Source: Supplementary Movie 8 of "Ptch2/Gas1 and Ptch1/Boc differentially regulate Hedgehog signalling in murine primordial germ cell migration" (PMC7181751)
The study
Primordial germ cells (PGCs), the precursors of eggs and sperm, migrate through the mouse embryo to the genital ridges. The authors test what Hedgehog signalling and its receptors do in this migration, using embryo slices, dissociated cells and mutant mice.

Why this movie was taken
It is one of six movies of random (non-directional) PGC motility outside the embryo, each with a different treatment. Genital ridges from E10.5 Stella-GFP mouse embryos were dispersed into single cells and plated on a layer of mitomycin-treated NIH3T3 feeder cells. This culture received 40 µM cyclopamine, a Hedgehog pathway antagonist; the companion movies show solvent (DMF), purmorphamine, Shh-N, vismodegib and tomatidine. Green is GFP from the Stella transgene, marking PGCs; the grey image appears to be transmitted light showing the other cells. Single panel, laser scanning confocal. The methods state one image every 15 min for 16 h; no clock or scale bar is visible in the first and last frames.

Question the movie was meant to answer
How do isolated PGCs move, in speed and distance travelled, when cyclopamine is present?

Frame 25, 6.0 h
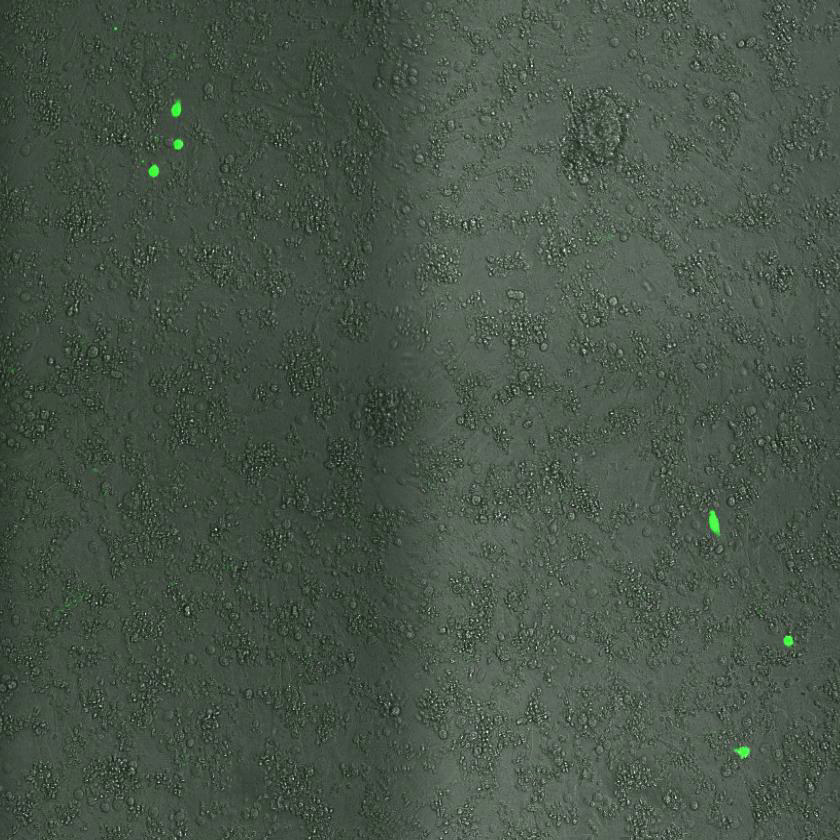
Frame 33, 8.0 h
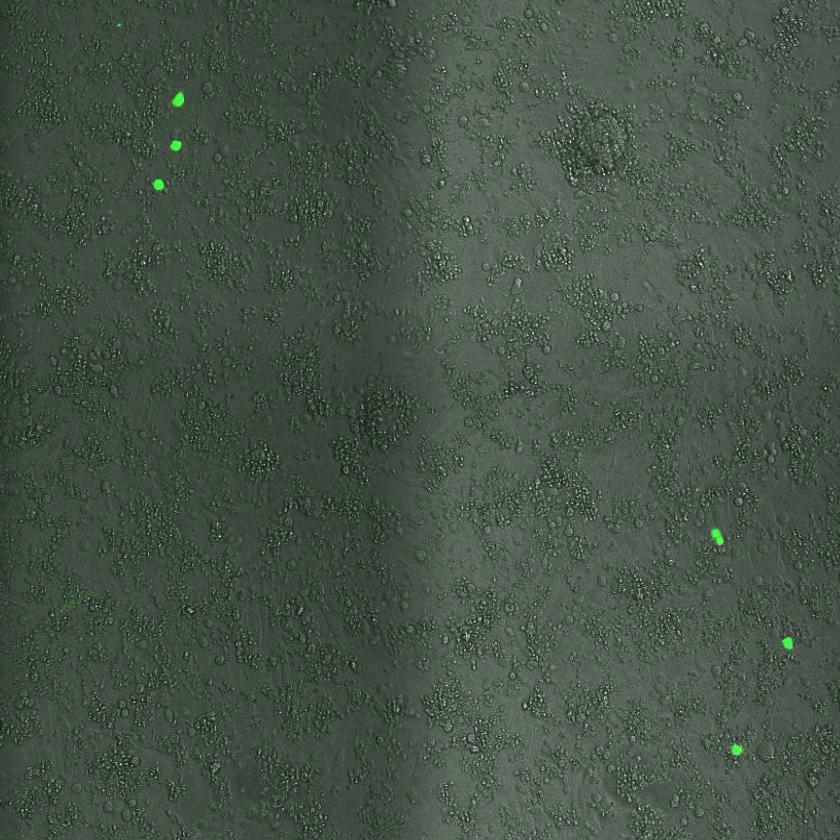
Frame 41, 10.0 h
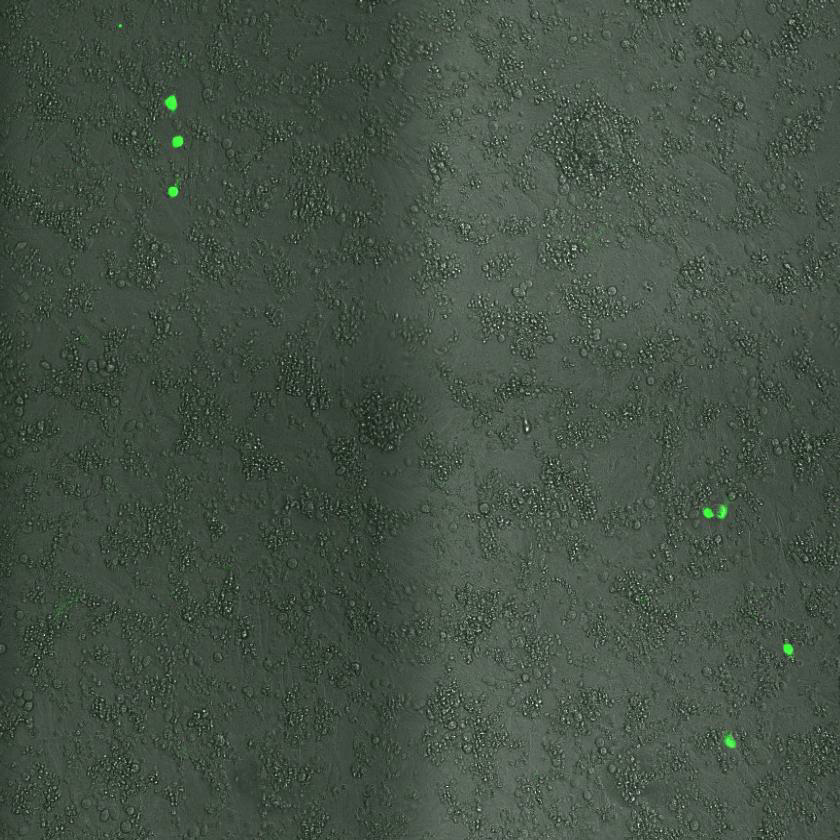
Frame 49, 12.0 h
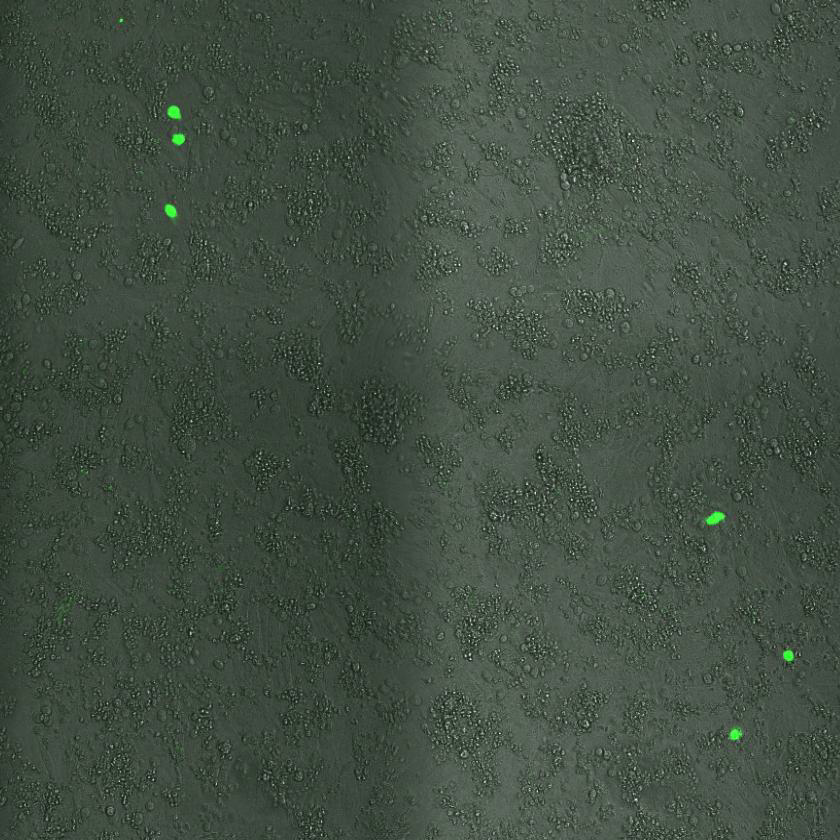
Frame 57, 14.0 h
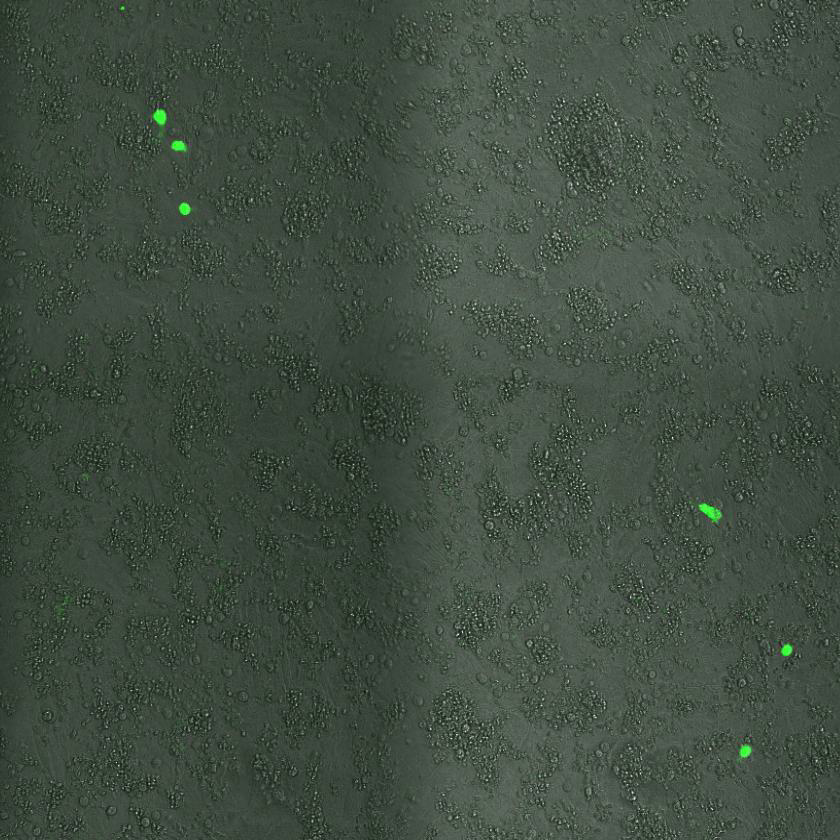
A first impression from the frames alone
Probable daughters separate, then find each other again instead of dispersing. A crawling, spindle-shaped PGC rounds up, becomes two-lobed by 8.0 h and shows a clear gap at 10.0-11.2 h. The two bodies are in contact again by 11.5 h and stay joined. For over an hour they remain about one and a half diameters apart and never wander off, although other PGCs nearby in time cover more than that. Random motility alone would usually carry sisters apart. Established knowledge: mouse germ cells around this stage can divide with incomplete cytokinesis and form bridge-linked cysts. Inference: a thin bridge below GFP detection may act as a tether, or E-cadherin-type adhesion may recapture the sister. If bridging occurs in isolated PGCs with Smoothened blocked and the gonad's layout removed, early cyst formation would be largely cell-intrinsic.

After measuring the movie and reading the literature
Newly divided germ cells part, then touch again
A migrating mouse germ cell in a dish appears to divide, and its two daughters sit a fraction of a cell width apart for about an hour and then touch again; this close to each other, chance would often produce that, and the same thing happened in one of five other dishes, without the drug.

In the cyclopamine culture one crawling germ cell rounds up at 7.25-7.5 h, becomes two-lobed by 8.0 h and yields two similar half-size bodies, which looks like a mitosis although no chromatin marker shows it. From 10.0 to 11.25 h two bodies are resolved; from 11.5 h to the end they form one object. The gap holds at every detection threshold in four frames (f42-45) and depends on threshold at f41 and f46. The first reader saw a real event.

Untested first: there is no membrane, bridge or adhesion label, and no dividing pair in the solvent movie, so mechanism cannot be decided here.

The reader's argument was that random motility would usually carry sisters apart. But the centres were only 14-18 px apart with cells 11-12 px wide, an edge gap of about 2-6 px. Pairing the real paths of this movie's other germ cells at those distances gives renewed contact within six frames in 36-61% of trials, and continued closeness in 51-68%. No tether is needed for this pair.

Across six movies I found seven probable divisions. Six pairs separated; two of six rejoined: this one and one under Shh-N, where the bodies were resolved for five frames and then moved on as one. Reunion is therefore not specific to blocking Smoothened. Four of six had not rejoined: Shh-N to 64 px, purmorphamine to 86 px, tomatidine to 44 and 32 px. Their follow-up was 4 to 27 frames, so late reunion is not excluded. The seventh, in vismodegib, never separated. A touching pair in the cyclopamine dish, not seen dividing, parted and reached 64 px.

Some measurements go against chance alone. Both rejoined pairs stayed joined to the end, which my model does not address. A start like the Shh-N gap gives re-contact within five frames in only 18-20% of trials. One tomatidine pair kept 15-29 px apart for 17 frames. The right-hand sister here was at the slow end of the range. These leave room for adhesion, or for a fine bridge hidden by 15-min sampling and colour compression, in some pairs. Contact before parting ran from about 0.75 to 5 h, so prolonged contact is not a uniform rule.

The source paper's figure for this assay, Fig. 2d, plots speed and distance only, and keyword searches of text and supplements found nothing on sisters. Incomplete cytokinesis from E10.5 and reversible, E-cadherin-dependent aggregation are known. What remains new is a live record of two pairs parting and touching again. That early cyst formation is cell-intrinsic does not follow. Interest is low.

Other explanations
Probabilities overlap where mechanisms can act together. (1) Adhesion such as E-cadherin contributes to the joined phases, about 0.5: for, both rejoined pairs stay joined and literature links E-cadherin to PGC coalescence; against, it does not explain approach across a gap, and 4 of 6 separated pairs had not rejoined; untested here. (2) A thin cytoplasmic bridge tethers this pair, about 0.15: for, incomplete cytokinesis is described from E10.5, distance stays within 18 px, the right sister is slow, a thread would be invisible; against, no green in the gap at f42-45, chance alone gives the distance, four other pairs reached 32-86 px; untested. (3) Smoothened block causes reunion, about 0.05: the only other reunion is under Shh-N, and a touching pair in this same dish parted; no solvent pair. (4) Two unrelated PGCs overlapping from the start, about 0.08: against, a single spindle at f23-29 becomes a disc, then two half-size bodies. (5) Movie artefact, under 0.03: frame differences are 9-11 grey levels throughout, with no repeats; f41 and f46 gaps are threshold-dependent.

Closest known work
Nearest opened: PMC8249907 (Tex14 cysts; passages). Same: PGCs proliferate with incomplete cytokinesis from E10.5, cysts fragment, about half of early bridges lack TEX14. Differs: fixed gonads in situ, no live isolated sisters. Also opened: PMC3188585 (Steel factor; passages). Same: Stella-GFP PGC time-lapse, balance of motility and aggregation, aggregation reversible, E-cadherin function needed for coalescence. Differs: embryos and slices, clumps rather than sister pairs. Not openable: Mork et al. 2012, 'Mouse germ cell clusters form by aggregation as well as clonal divisions' (PMC3295915), known by title only and by title the closest. PMC12978699: abstract only. What is left as new: only the live record of two dispersed probable sister pairs parting and touching again.

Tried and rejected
'Random motility would usually carry sisters apart': rejected for this pair by the path-pairing model. Its limits: 5 tracks in this movie, blob centres shift with shape and one track begins as a merged pair (inflates steps), and contact duration is not modelled. GFP continuity across the gap: none, uninformative for thin bridges. Gap at f41 and f46: not threshold-robust. Cyclopamine specificity: rejected by the Shh-N pair. Contact time before parting across the 6 separated pairs ranges from about 0.75 h (tomatidine) to 5 h (purmorphamine, Shh-N), so my earlier 'one to five hours' was too narrow, and contact is not uniformly long. The top-left touching pair here was not seen dividing and is not counted in 2 of 6; it parts at f14, comes back from 49 to 26 px by f49 and reaches 64 px, so approach without contact also occurs. Fragments near (587,220) in the purmorphamine movie were set aside as shed pieces. Untested: bridge, adhesion, chromatin, solvent pair. No micron scale.

